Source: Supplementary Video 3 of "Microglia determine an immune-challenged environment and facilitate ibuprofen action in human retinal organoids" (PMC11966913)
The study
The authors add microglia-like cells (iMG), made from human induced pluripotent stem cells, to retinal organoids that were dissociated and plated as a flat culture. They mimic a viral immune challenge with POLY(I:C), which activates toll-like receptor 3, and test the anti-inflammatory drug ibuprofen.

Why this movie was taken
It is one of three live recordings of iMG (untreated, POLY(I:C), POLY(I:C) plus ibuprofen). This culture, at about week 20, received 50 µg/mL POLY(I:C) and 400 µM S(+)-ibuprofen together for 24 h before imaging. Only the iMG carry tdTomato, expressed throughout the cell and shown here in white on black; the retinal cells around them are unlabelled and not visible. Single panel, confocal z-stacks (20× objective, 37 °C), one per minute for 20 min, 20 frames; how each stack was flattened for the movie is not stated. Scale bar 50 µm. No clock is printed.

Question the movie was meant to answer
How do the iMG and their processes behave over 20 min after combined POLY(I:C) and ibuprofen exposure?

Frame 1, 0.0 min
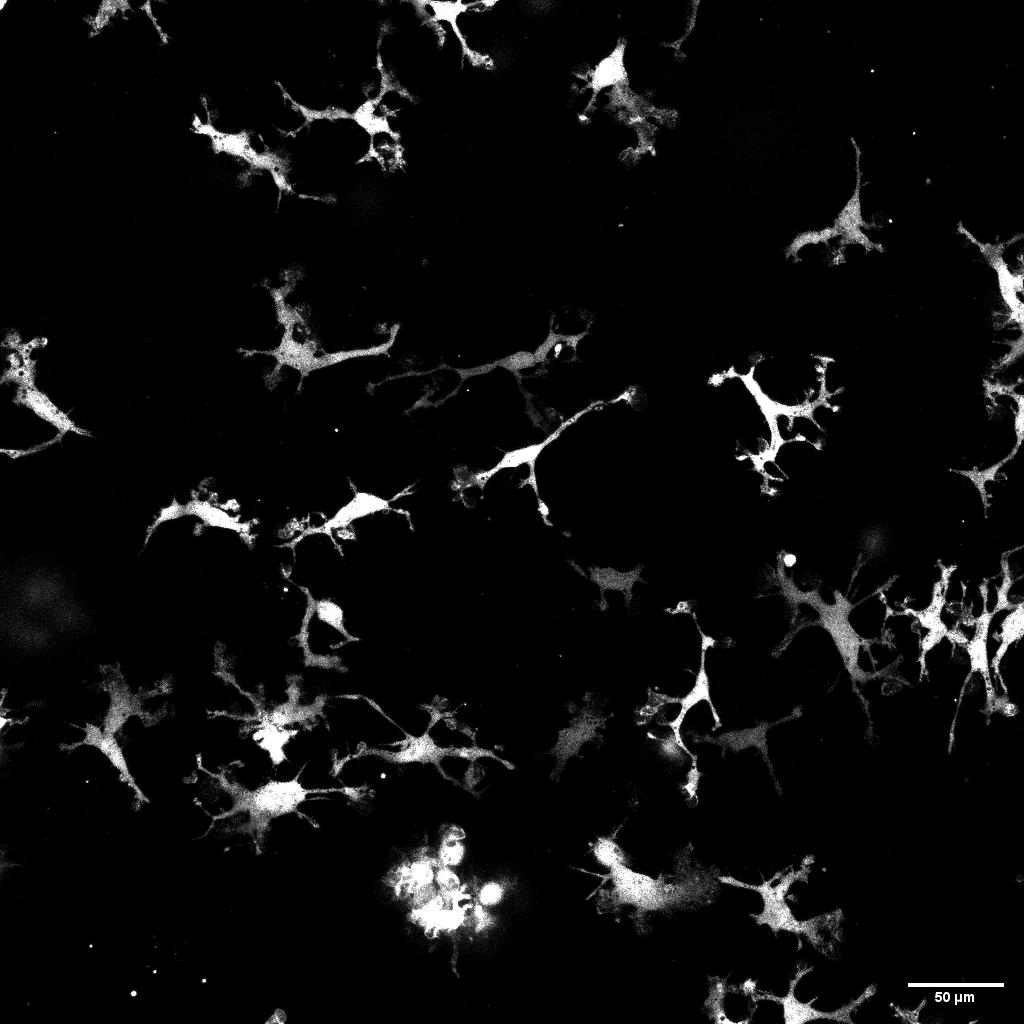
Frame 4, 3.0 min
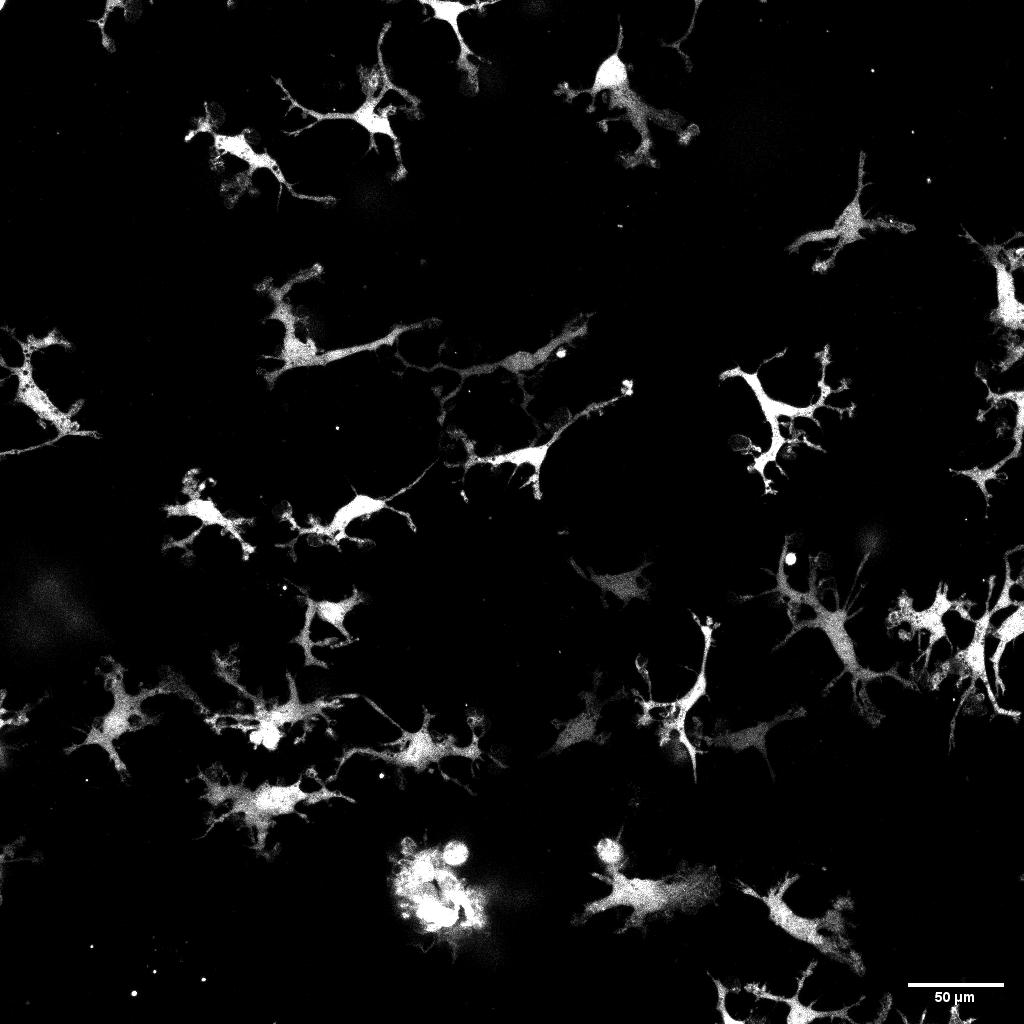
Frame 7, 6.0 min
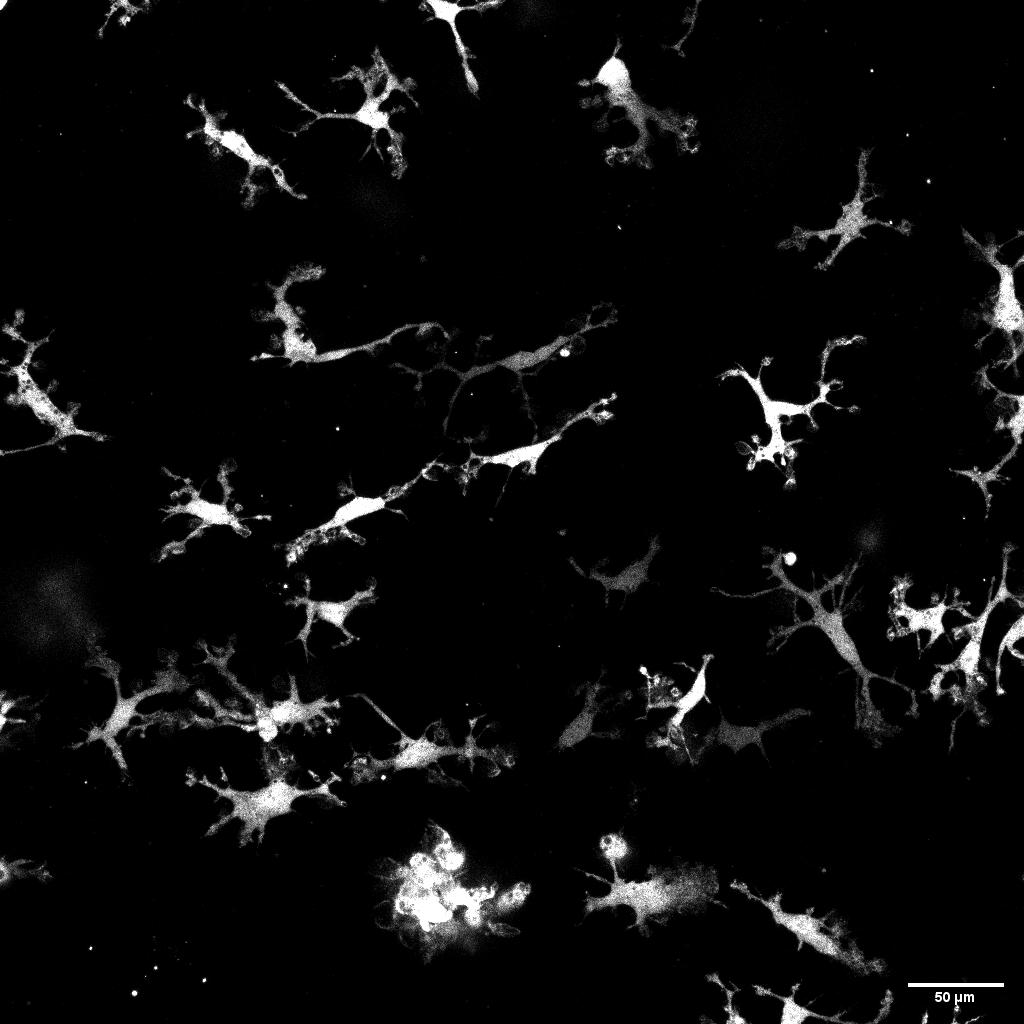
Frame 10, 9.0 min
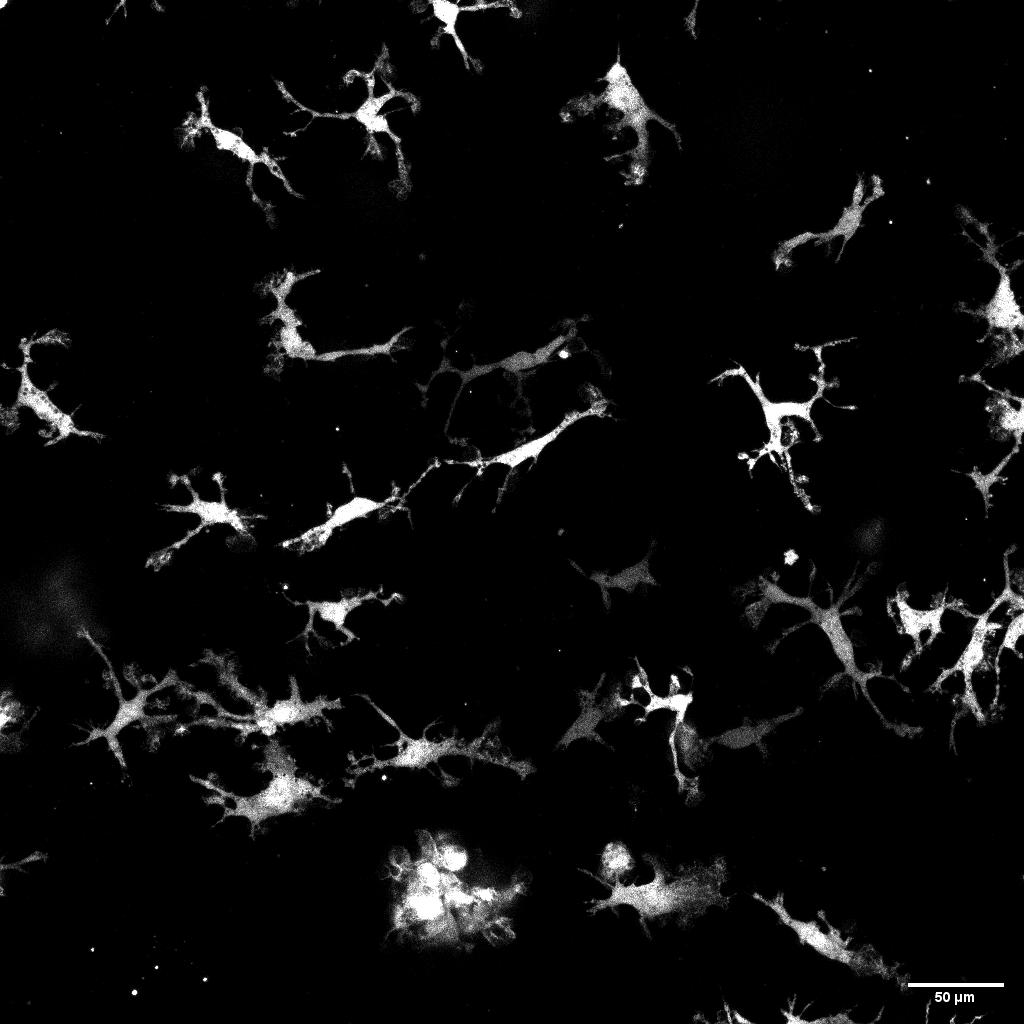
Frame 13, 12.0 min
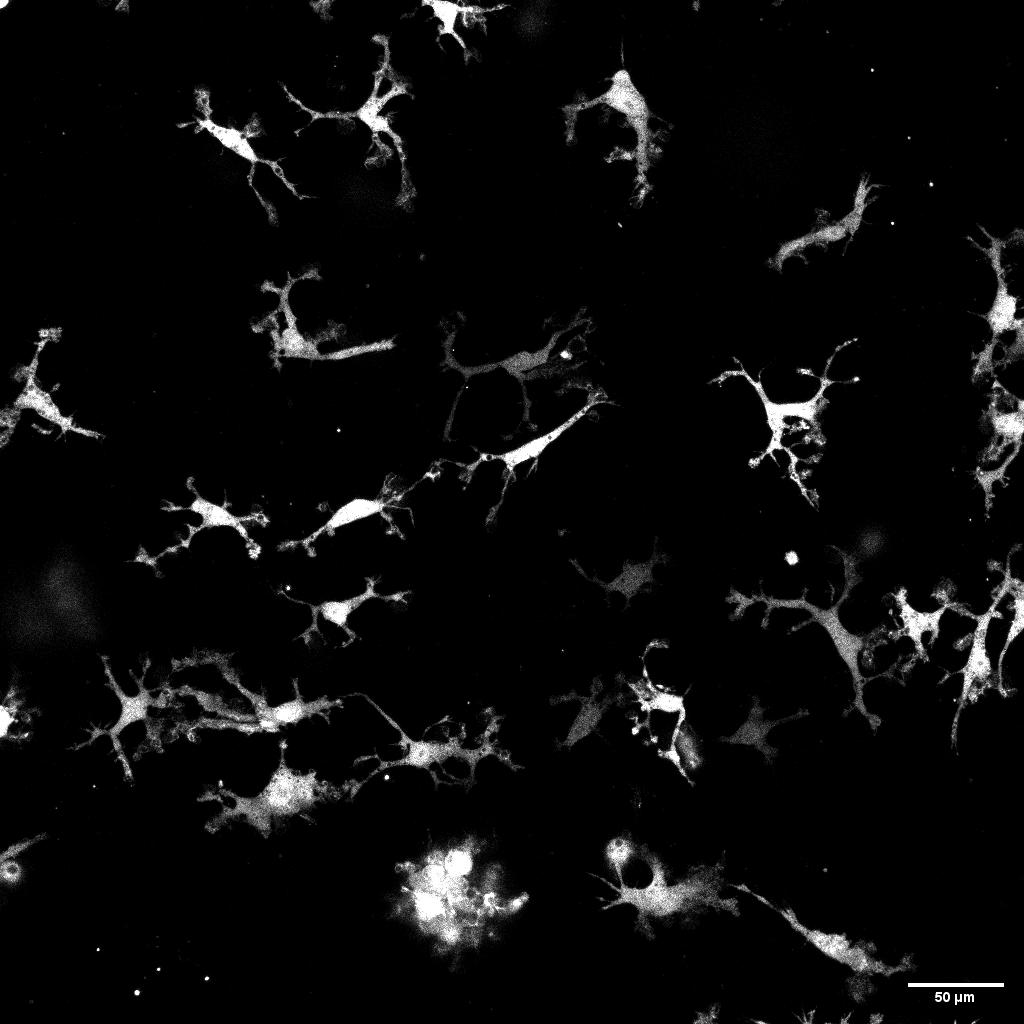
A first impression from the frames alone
One straight, thread-like arm persists for the whole movie while the same cell remodels its other arms. Seen: a narrow, straight arm with a small bend at its far end keeps nearly the same line and length through all 20 frames. The same cell's other arms and ruffles change within minutes. The far end thins late, as the neighbouring arms draw back, but the thread remains. Known: stable microglial processes can be microtubule-supported, and myeloid cells can form tunnelling nanotubes or adhesion tethers. Inference: one cell runs two kinds of process side by side, a fast actin-rich probing set and one long-lived, probably taut, tether anchored to a neighbour or an unlabelled retinal fibre. The earlier notes do not mention it.

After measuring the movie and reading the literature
One microglial arm outlasts its cell's other arms
One thin arm of a human microglia-like cell keeps nearly the same sloping path for 19 minutes while several other arms of that cell come and go, but its outer end changes, and similar long-lived arms occur in untreated cells.

What this movie cannot test comes first: there is no second label, no raw stack and no cut, so attachment, tension, microtubules and cargo transfer are inference.

Microglia usually keep a few lasting branches among short-lived probing ones. The reader picked one thread-like arm on one cell and read it as a taut tether. Its sloping part is real and long-lived: it holds 42 ± 1.4°, is more than 90% filled in 19 of 20 frames, and its bend moves 1.4 µm raw or 2.8 µm after one drift correction. Four other sectors around the same soma are filled in only 9 to 13 of 20 frames. The right-hand arm's base is equally persistent, so this is not the cell's only stable arm.

The claim of constancy fails at the far end. There the signal nearly vanished in frames 9-11, came back longer while the neighbouring iMG touched again in frames 12-14, and then stayed. The neighbour may have supplied part of it. The slope's distal part lost about 73% of its signal while the whole image lost 18%, and a thickening shifted soma-ward at 0.4 to 1.1 µm/min depending on the measure.

The tether idea has one natural test. Thread and neighbour were joined at threshold in 10 of 20 frames. After frame 14 the neighbour withdrew about 20 µm, and neither the bend nor the far segment followed. One event argues against the neighbour bearing the thread at the end; it does not exclude an earlier bridge. Support from substrate or unlabelled retinal cells is the likeliest remaining reading.

It is not special to ibuprofen. Long-lived thin arms passed the same test in 2 of 3 chosen control arms and 2 of 2 chosen POLY(I:C) arms. Soma-ward shifts are mixed among those arms, so I no longer suggest that this part is specific to this thread.

The paper uses the movies for a pooled surveillance index (Figs 3c, 5e) and fixed-time branch length and endpoints (Supplementary Fig. 7b), not single-arm lifetimes. The nearest paper opened, PMC9674339, already separates filopodia from thicker microtubule-based branches. What remains is one timed example in human retinal co-culture. Labelling retinal neurites, glia and microtubules, with raw z-stacks, would show what lies under the bend.

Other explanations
1. Taut tether or tunnelling nanotube borne by the neighbouring iMG for the whole movie: about 7%. For: joined at threshold in 10/20 frames; faint trace from retreating tip to thread in frame 18. Against: the one late retreat moved neither kink nor far segment. A brief bridge earlier: about 20%, not excluded.
2. Far segment partly the neighbour's, meeting the arm at the kink or left behind as a fibre: about 20%. For: dim point at the kink in frames 1-5, and far segment longer after re-contact in frames 12-14. Against: continuous line in most zoomed frames 7-16; it stays when the neighbour leaves.
3. Microtubule-supported process: about 35%, compatible with the best reading. For: thicker microglial branches carry microtubules. Against: no label, and those developmental branches were highly dynamic.
4. Thread repeatedly replaced: slope under 5% (19/20 frames occupied at one-minute steps); far segment about 25%.
5. Debris not continuous with the cell: under 5%, it joins the soma in the zoomed frames.
6. Artefact: under 3%. Frame differences 5.5-7.0 with no repeats; registration uncertainty is 1-3 µm and cannot make the pattern.

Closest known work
Nearest opened: PMC9674339 (passages), zebrafish microglia. Same: thin actin filopodia versus thicker microtubule-based branches, described in its discussion as a stable cellular backbone (citing Bernier 2019 and Davalos 2005). Differs: in vivo, labelled cytoskeleton; its own branches were highly dynamic.
PMC8527836 (passages): microglia-to-microglia F-actin connections, some in untreated cells, retracting after cargo transfer. Differs: cargo transfer shown; none testable here.
PMC3026789 (passages): retinal explant microglia, population process velocity and dendritic morphology, no single-process lifetime in those passages.
PMC9786993 and PMC9023195 (abstracts only): retraction fibres and migrasomes. Differs: no vesicle shown here.
LEFT AS NEW: one timed example in a human iPSC microglia and retinal co-culture.

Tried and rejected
Neighbour as whole-movie anchor: did not fit its one late retreat. Ibuprofen-specific: rejected, comparable arms in 2 of 2 other movies. Thickening unique to this thread: rejected. An earlier two-arm check showed no clear shift, but the wider check is mixed: of five other arms, peak position moved soma-ward at more than 1 µm/min in three (1.55, 1.43, 1.31), with a strong centroid trend in only one of them (rho -0.91, branching arm, path drawn from the soma outward), weak in two (0.31, 0.37) and about none in one (-0.16). The fifth is a two-cell bridge (0.68). Bleaching: 18% global loss cannot give 73% distal loss; focus loss untested. Treatment comparison of segment counts: dropped, because counts change with threshold (main 34-43, control 40-51, POLY(I:C) 19-39). The ten-bead drift estimate disagrees with the three-bead one (0.7 against about 4 px in x), so both raw and corrected shifts are given.

